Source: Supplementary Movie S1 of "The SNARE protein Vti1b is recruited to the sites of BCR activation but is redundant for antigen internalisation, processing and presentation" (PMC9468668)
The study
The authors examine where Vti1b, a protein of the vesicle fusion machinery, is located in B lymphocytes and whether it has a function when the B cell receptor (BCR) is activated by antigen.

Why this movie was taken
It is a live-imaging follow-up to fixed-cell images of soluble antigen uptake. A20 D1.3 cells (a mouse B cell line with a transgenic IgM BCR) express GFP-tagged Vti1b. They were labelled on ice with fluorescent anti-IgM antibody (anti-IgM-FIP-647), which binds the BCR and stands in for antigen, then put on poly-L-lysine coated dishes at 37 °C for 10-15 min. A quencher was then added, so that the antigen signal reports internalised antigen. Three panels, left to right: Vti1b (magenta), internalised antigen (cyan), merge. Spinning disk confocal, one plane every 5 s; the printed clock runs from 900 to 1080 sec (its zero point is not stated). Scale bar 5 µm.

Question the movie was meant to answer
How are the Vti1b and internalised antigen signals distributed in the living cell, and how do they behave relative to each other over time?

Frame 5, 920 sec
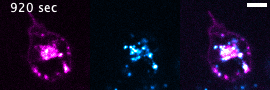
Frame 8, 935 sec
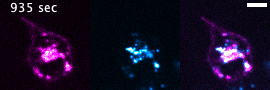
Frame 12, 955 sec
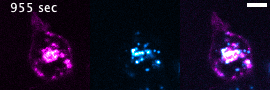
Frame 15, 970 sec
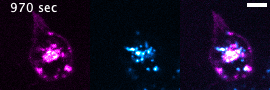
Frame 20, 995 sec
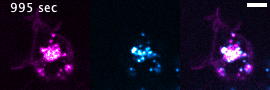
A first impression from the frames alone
A cortical Vti1b compartment glides steadily along the membrane for almost 2 min, in step with sideways migration of the protrusion, then stops. Seen: one Vti1b spot near the protrusion base at about 920 sec can be followed through nearly every frame to about 1030. It travels roughly 4.5-5 µm along the cortex in one direction (about 0.04-0.05 µm/s), then stays within about 1 µm until 1080. Between about 930 and 1060 the protrusion tip shifts sideways in the same direction by a similar distance. The central cluster moves only about 1 µm, so whole-cell drift does not explain this. Established: microtubule motors usually move endosomes several-fold faster, in bursts; cortical actin flow is typically tens of nm per second. Inference: the compartment may be tethered to a flowing or rotating cortex, or held at the base of a sideways-moving protrusive zone. The notes recorded only a 1 µm piece of this movement (995-1010). It raises the possibility that cortical actin positions some Vti1b endosomes while microtubules move others. The main weakness is identity: the 5 s interval leaves room for a swap between neighbouring spots.

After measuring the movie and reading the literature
Vesicles creep along B-cell edge, then stop
In one B cell, an antigen-carrying vesicle just under the surface creeps steadily along the cell edge for almost two minutes and then stops, and a second vesicle on the opposite edge creeps in the same direction, but the motion does not follow the cell's shifting protrusion as first proposed.

The cause of this movement cannot be tested here: the movie has one cell, one plane, 5-s frames and no cytoskeletal marker.

What is seen: a Vti1b compartment appears under the membrane near the base of the protrusion at about 920 s and creeps along the upper cortex. It is detected in all 33 remaining frames with one weak competing peak, covers 4.8 µm net in 110 s at about 0.04 µm/s, goes forward in 18 of 22 steps, and then halts apart from a slow drift. Internalised antigen travels with it until about 1050 s and not along displaced paths, which largely answers the worry about swapped neighbours. Antigen then fades while Vti1b stays, unexplained.

The proposed coupling to the protrusion fails. Between 920 and 935 s the protrusion swings 2 µm left while the spot moves right. After the spot stops, the protrusion continues. Stepwise changes are uncorrelated; only the overall trend is shared.

An unmentioned feature is a counterpart on the opposite side: an antigen-free spot on the lower cortex glides 3 µm in the same image direction at 0.049 µm/s, and a top-right spot does so early. In all, 4 of 17 cortical tracks glide, one of them uncertain, and all go right; 13 do not glide, and the tightest linking leaves 2 of 13. On a circle, upper and lower motions are opposite rotations, so the cortex is not turning. With spots masked, the faint rim texture still shifts clockwise at the top and counter-clockwise below, about 6° in 20 s. That favours flow along both flanks, but spot halos and mask bias may produce it, and my control was not independent.

Against flow: most cortical spots do not glide, the right-side rim shows no reliable shift, the two main gliders stop at different times, and their steps are not significantly correlated. Single endosomes held by myosin or moved slowly by motors remain a serious rival (about 30%, flow about 50%).

The paper says antigen vesicles moved with Vti1b and circles this same spot in Fig. 2D from 930 to 975 s as colocalisation; I found no statement of its path, speed, arrest or counterpart in what I read. Fig. 3 shows Vti1b at actin foci in fixed cells on antigen-coated glass, a hint only. Organelles moving with cortical actin at 0.03 µm/s are known in chromaffin cells, and myosin-Vb tethering of peripheral endosomes in HeLa cells. What remains new is modest: slow, directed, two-sided cortical gliding of Vti1b compartments in one B cell. Fast 3D imaging with LifeAct and acute latrunculin or nocodazole would decide.

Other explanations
1) Individual endosomes moved slowly by motors, or held by a myosin tether, without bulk flow: about 30%. For: 13 of 17 tracks do not glide, separate stop times, uncorrelated steps; myosin-Vb-bearing endosomes show slow actin-based speeds binned at 0-0.15 µm/s in PMC2533098. Against: all 4 gliders go right; weak masked-rim shift. Bursts shorter than 5 s would be averaged, so they are not excluded.
2) Rolling or 3D deformation seen in one plane: about 15%. For: nucleus moves about 1 µm right and the left edge moves in. Against: spots 4 times faster than the nucleus, other spots still. Needs 3D; cannot be run.
3) Rotation of the whole cortex: about 2%. Against: opposite angular senses at top and bottom.
4) Tether to the base of a migrating protrusion: about 3%. Against: opposite motion at f5-8, spot stops while protrusion continues.
5) Identity swap: low for the top spot (antigen co-motion); not excluded for f30-37.
6) Stage drift, repeated or spliced frames: no sign.

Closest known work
Nearest for this cell and cargo: PMC9468668 (source; passages and figures opened): same movie, co-movement stated. New: path, speed, arrest, opposite-side counterpart, lack of coupling to the protrusion.
PMC8755761 (SHIP; passages opened): same cell line and lab, antigen vesicles tracked with TrackMate at one slice per 5 s; no cortical glide or flow in the passages read.
Nearest for the mechanism: PMC6190647 (passages opened): chromaffin organelles move with cortical F-actin, 0.03 µm/s expansions, 0.1 µm/s comets; similar speed, but toward or away from the membrane after stimulation.
PMC2533098 (passages opened): myosin-Vb tethers peripheral endosomes in HeLa; slow actin-based motion; no directed glide along the cortex in the passages read. Supports rival 1.
PMC10715734 (passages opened): actin foci move centripetally and retrograde flow drives BCR microclusters at B-cell contacts; surface, not endosomes.
PMC12849310 (passages opened): detached Dictyostelium, front-to-rear cortical flow about 0.35 µm/s; much faster, no endosomes.

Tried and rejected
First, loosely gated tracker hopped to protrusion texture; discarded. Protrusion coupling rejected. Whole-cortex rotation rejected. Extracellular antigen debris as a drift marker: no dot stayed fixed, not usable. Step correlation of top and bottom spots: not significant. Glider count falls to 2 of 13 at the tightest gate. Rim-texture flow with spots masked: weak shifts in the expected senses at top and bottom, none reliable on the right; at 10 s the bottom shift is only 1.5°; mask bias possible and the added-signal control was not independent. Fourth glider f30-37 not relied on. Antigen loss from 1055 s: defocus, separation or true loss not resolved.

